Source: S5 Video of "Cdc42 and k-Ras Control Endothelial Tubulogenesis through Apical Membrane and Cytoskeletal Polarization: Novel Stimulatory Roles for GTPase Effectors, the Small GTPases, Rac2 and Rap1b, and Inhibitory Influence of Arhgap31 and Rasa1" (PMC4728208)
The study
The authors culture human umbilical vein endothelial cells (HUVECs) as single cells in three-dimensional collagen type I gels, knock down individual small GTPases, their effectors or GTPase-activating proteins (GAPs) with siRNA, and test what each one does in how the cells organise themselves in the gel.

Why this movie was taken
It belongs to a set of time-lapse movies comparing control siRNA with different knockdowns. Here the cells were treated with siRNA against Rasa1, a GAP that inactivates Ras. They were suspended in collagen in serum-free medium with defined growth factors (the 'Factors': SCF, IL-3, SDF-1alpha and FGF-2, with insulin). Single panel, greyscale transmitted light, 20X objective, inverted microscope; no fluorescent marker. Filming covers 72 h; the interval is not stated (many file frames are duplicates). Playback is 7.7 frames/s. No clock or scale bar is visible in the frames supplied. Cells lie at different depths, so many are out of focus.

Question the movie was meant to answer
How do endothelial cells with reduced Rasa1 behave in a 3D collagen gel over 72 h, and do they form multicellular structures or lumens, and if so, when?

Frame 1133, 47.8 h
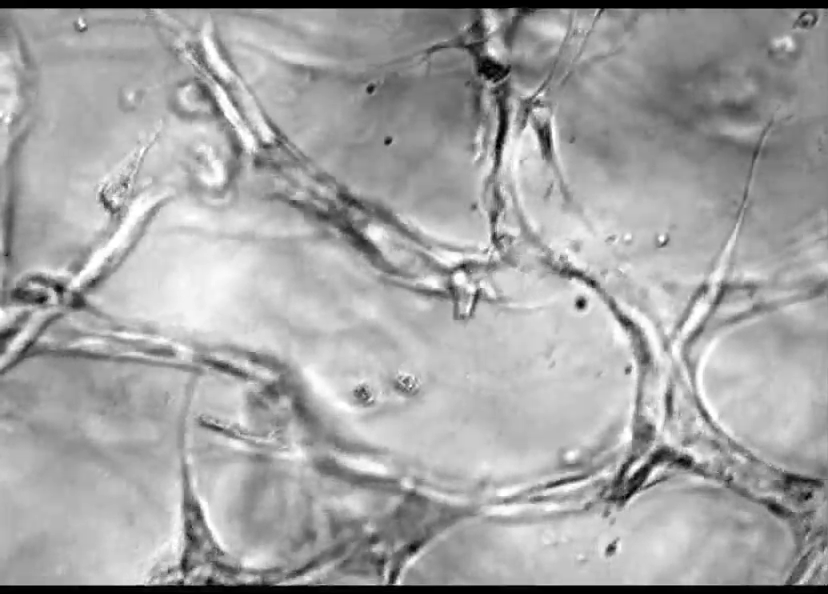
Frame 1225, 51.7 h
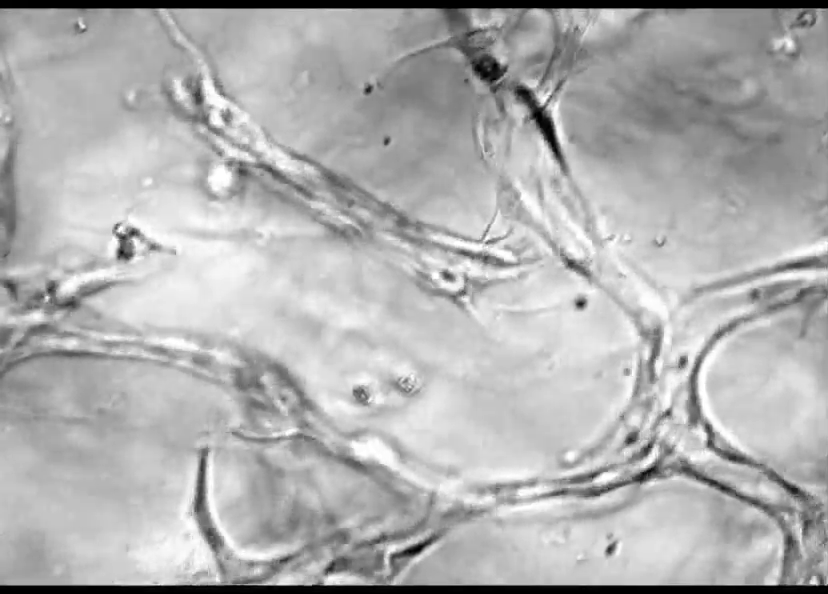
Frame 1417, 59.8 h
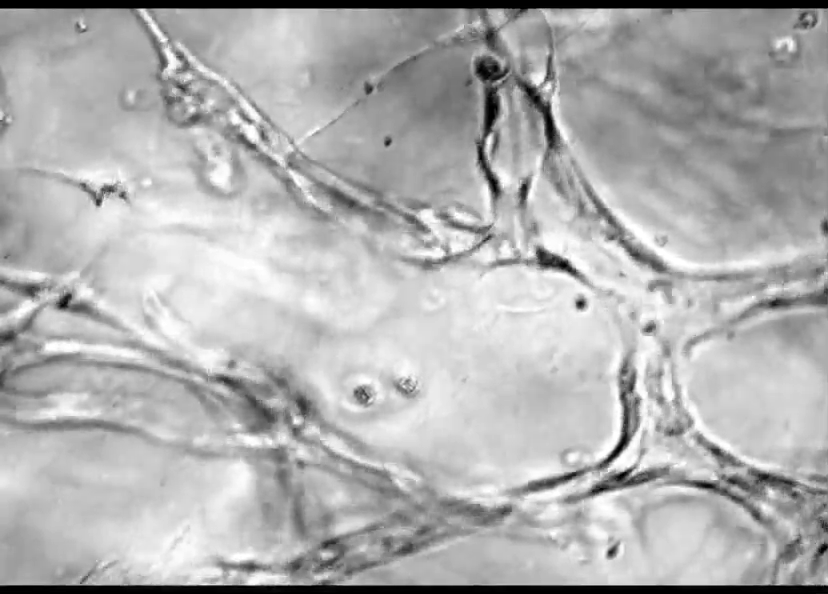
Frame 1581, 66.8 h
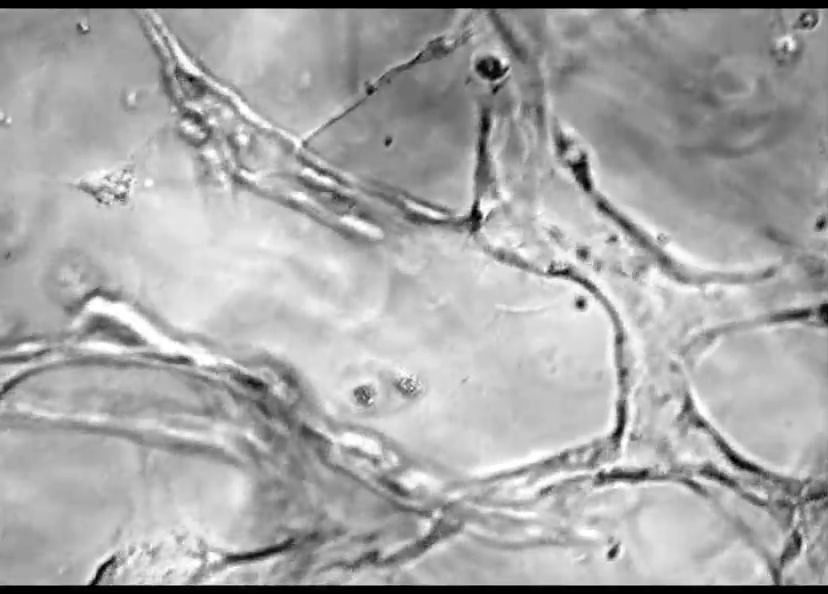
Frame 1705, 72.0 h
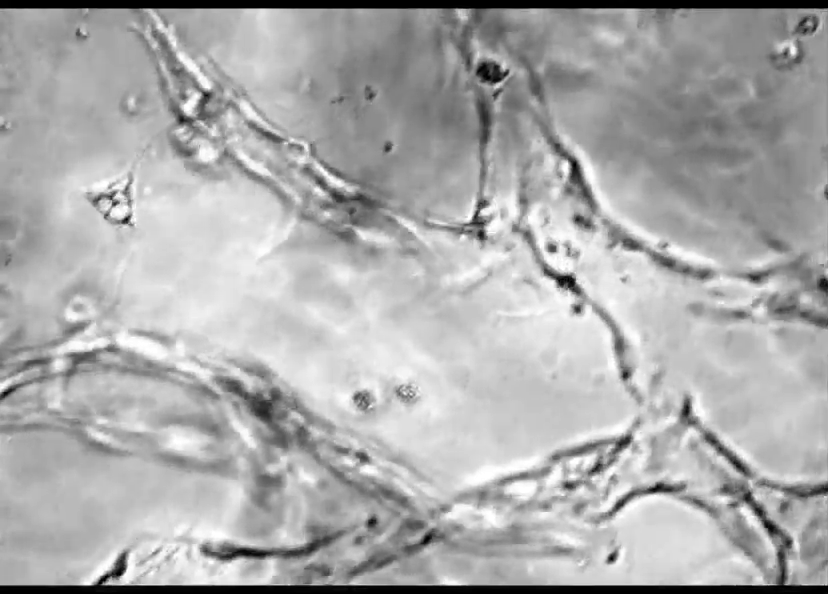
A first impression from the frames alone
The vacuolated triangular cell appears to be the tip of the left branch, left behind when the branch withdrew. Seen: at 43-49 h the upper end of the left branch is a ruffled tip. By 51.4-51.7 h the tip is dark and joined to the branch by a narrowed part. By 53.5 h a compact body sits alone at that spot while the branch ends well below it. It stays there, probes with thin processes, and later holds several dark-rimmed clear compartments up to 72 h. My notes treated its vacuoles without asking where it came from. Inference: the network shed a tip cell, or pinched off part of one, and vacuolation followed loss of the broad contact. It could be a surviving cell restarting vacuole formation, or a stressed fragment. The order (detachment first, compartments hours later) is a testable sequence.

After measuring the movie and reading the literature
The "shed tip" was probably a visiting cell
In one movie, one small bubble-filled cell that seems to be left behind by a withdrawing vessel branch can be followed back to a separate cell that crawled in from the left about ten hours earlier, and it already held clear compartments before the branch pulled away.

What cannot be tested first: with one transmitted-light channel there is no nucleus, membrane, depth or viability signal, so identity rests on following shapes. All of this concerns 1 cell and 1 separation in 1 Rasa1 movie.

The first reader saw a dark tip on the left branch at 51 h, a lone body there at 53.5 h, and clear compartments later, and proposed that the network shed its tip cell, which then made vacuoles. The end points are right. The history is not.

Followed backwards, the body is a sharply focused cell that lay apart from the pale branch. At about 40 h it sits at the far left along a cord; it sends a thin process across the pale branch, already formed, and by 41.2 h has its body on it. It crosses, climbs back over the branch's pale head between 42 and 45 h, and from 46 h sits beside or above the blunt branch end, sometimes with a visible gap. Focused material was tracked in 116 of 116 decoded frames from 901 to 1246; from frame 976 no step exceeds 15 px, but earlier jumps reach 30 px where cell and cord share a mask, and those were settled by eye. It is sharper than the branch at 5 of 5 frames measured, which suggests, but does not prove, another depth. At about 52 h the branch thins and withdraws; the visitor stays.

The proposed order also fails. A counter with a 13% hit rate at cell-free places scores the cell positive in 88-100% of frames at 49-52 h, before separation; it falls to background at 56-58 h and rises again from 60 h (examples). Vacuolation was intermittent and did not begin with loss of contact. Against this reading, the late compartments are larger and more numerous by eye.

The weak point is the overlap at 42-45 h, where an exchange of identity with the pale head is possible; touching and overlying cannot be told apart either. I put the visiting-cell origin at about 85%. Why the branch withdrew is untested.

The elements are ordinary here. Solitary cells occur in 3 of 3 other movies sampled, and control S1 contains 1 clear loss of a terminal cell; these numbers cannot test a Rasa1 effect. The source paper, the nearest one opened, describes motility with vacuolation in controls and cells coming apart in some knockdowns, and mentions S5 only for faster tube formation. Figs 1, 3, 4 and 5 were viewed.

One weak lead: in control S1 the detaching cell opens a large compartment about half an hour after frame 1321, then shrinks it. It is a single unlabelled event.

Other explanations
1. The branch shed its own tip cell (first reader): about 10%. For: dark body at the narrowed branch end at 51-52 h. Against: traced to a separate cell that arrived after the branch had formed; needs an identity swap in the pale head at 42-45 h.
2. The visiting cell joined the branch and later detached (whole-cell contact, then separation): a sub-case of the best explanation, perhaps 40% within it. For: apparent contact at 1159 and 1186-1213. Against: gaps at 1150 and 1168-1180. Transmitted light cannot decide.
3. Pinched-off anucleate fragment: about 3%. For: small size. Against: traced to a whole-looking crawling cell; active for about 20 h afterwards. Nucleus not tested.
4. Stressed or dying cell: about 10% as a state, independent of origin. For: many large vacuoles late, no network rejoined. Against: compartments fade at 54-58 h and return, and the cell keeps moving. No viability dye.
5. Spliced or shifted frames: no jump above 9 grey levels between 40 and 54 h (highest in that interval 8.84 at frame 1063; 95th percentile of the movie 7.77; largest 14.4 at frame 1702). Drift was not measured separately; a stationary out-of-focus speck stays in place in the crops.

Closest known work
Nearest opened: PMC4728208, the source paper (passages): same system; EC motility, intracellular pinocytic vacuoles and, in other knockdowns, interacting cells coming apart. Differs: does not follow this cell or the order of contact and vacuolation. Left as new: only the history of one cell, which carries no new principle.
PMC5598984 (opened at passages): vacuoles form and fuse as an intermediate step in EC lumen formation in 3D; no single-cell history of contact.
Not opened, abstract only: PMC7307772 (GTPase control of vacuole formation), PMC3899873 (model of vacuolation and cell-cell repulsion), PMC8876457 (EC death in RASA1/EPHB4 loss; weakly relevant to the stressed-cell rival).
Searches on tip detachment and cells leaving sprouts returned nothing closer.

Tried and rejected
First compartment counter rejected: it scored texture as compartments in every frame. Second counter had a cell-free control (13%) and found the compartments visible by eye at 1174-1264, 1510, 1639 and 1705, though it undercounts at 1705; its control is cell-free gel, not vacuole-free cells, though the same cell scores 0-12% at 40-44 and 56-58 h. Tracking thresholds 3.5 (80 frames lost going back) and 5.5 (2 lost back, 86 lost forward) rejected for 4.5. Tracking before frame 901 not relied on: cell and cord merge in the mask. One script stopped on an undecoded frame number. A Rasa1-specific shedding effect is not supported: the one clear shed terminal cell was in a control.

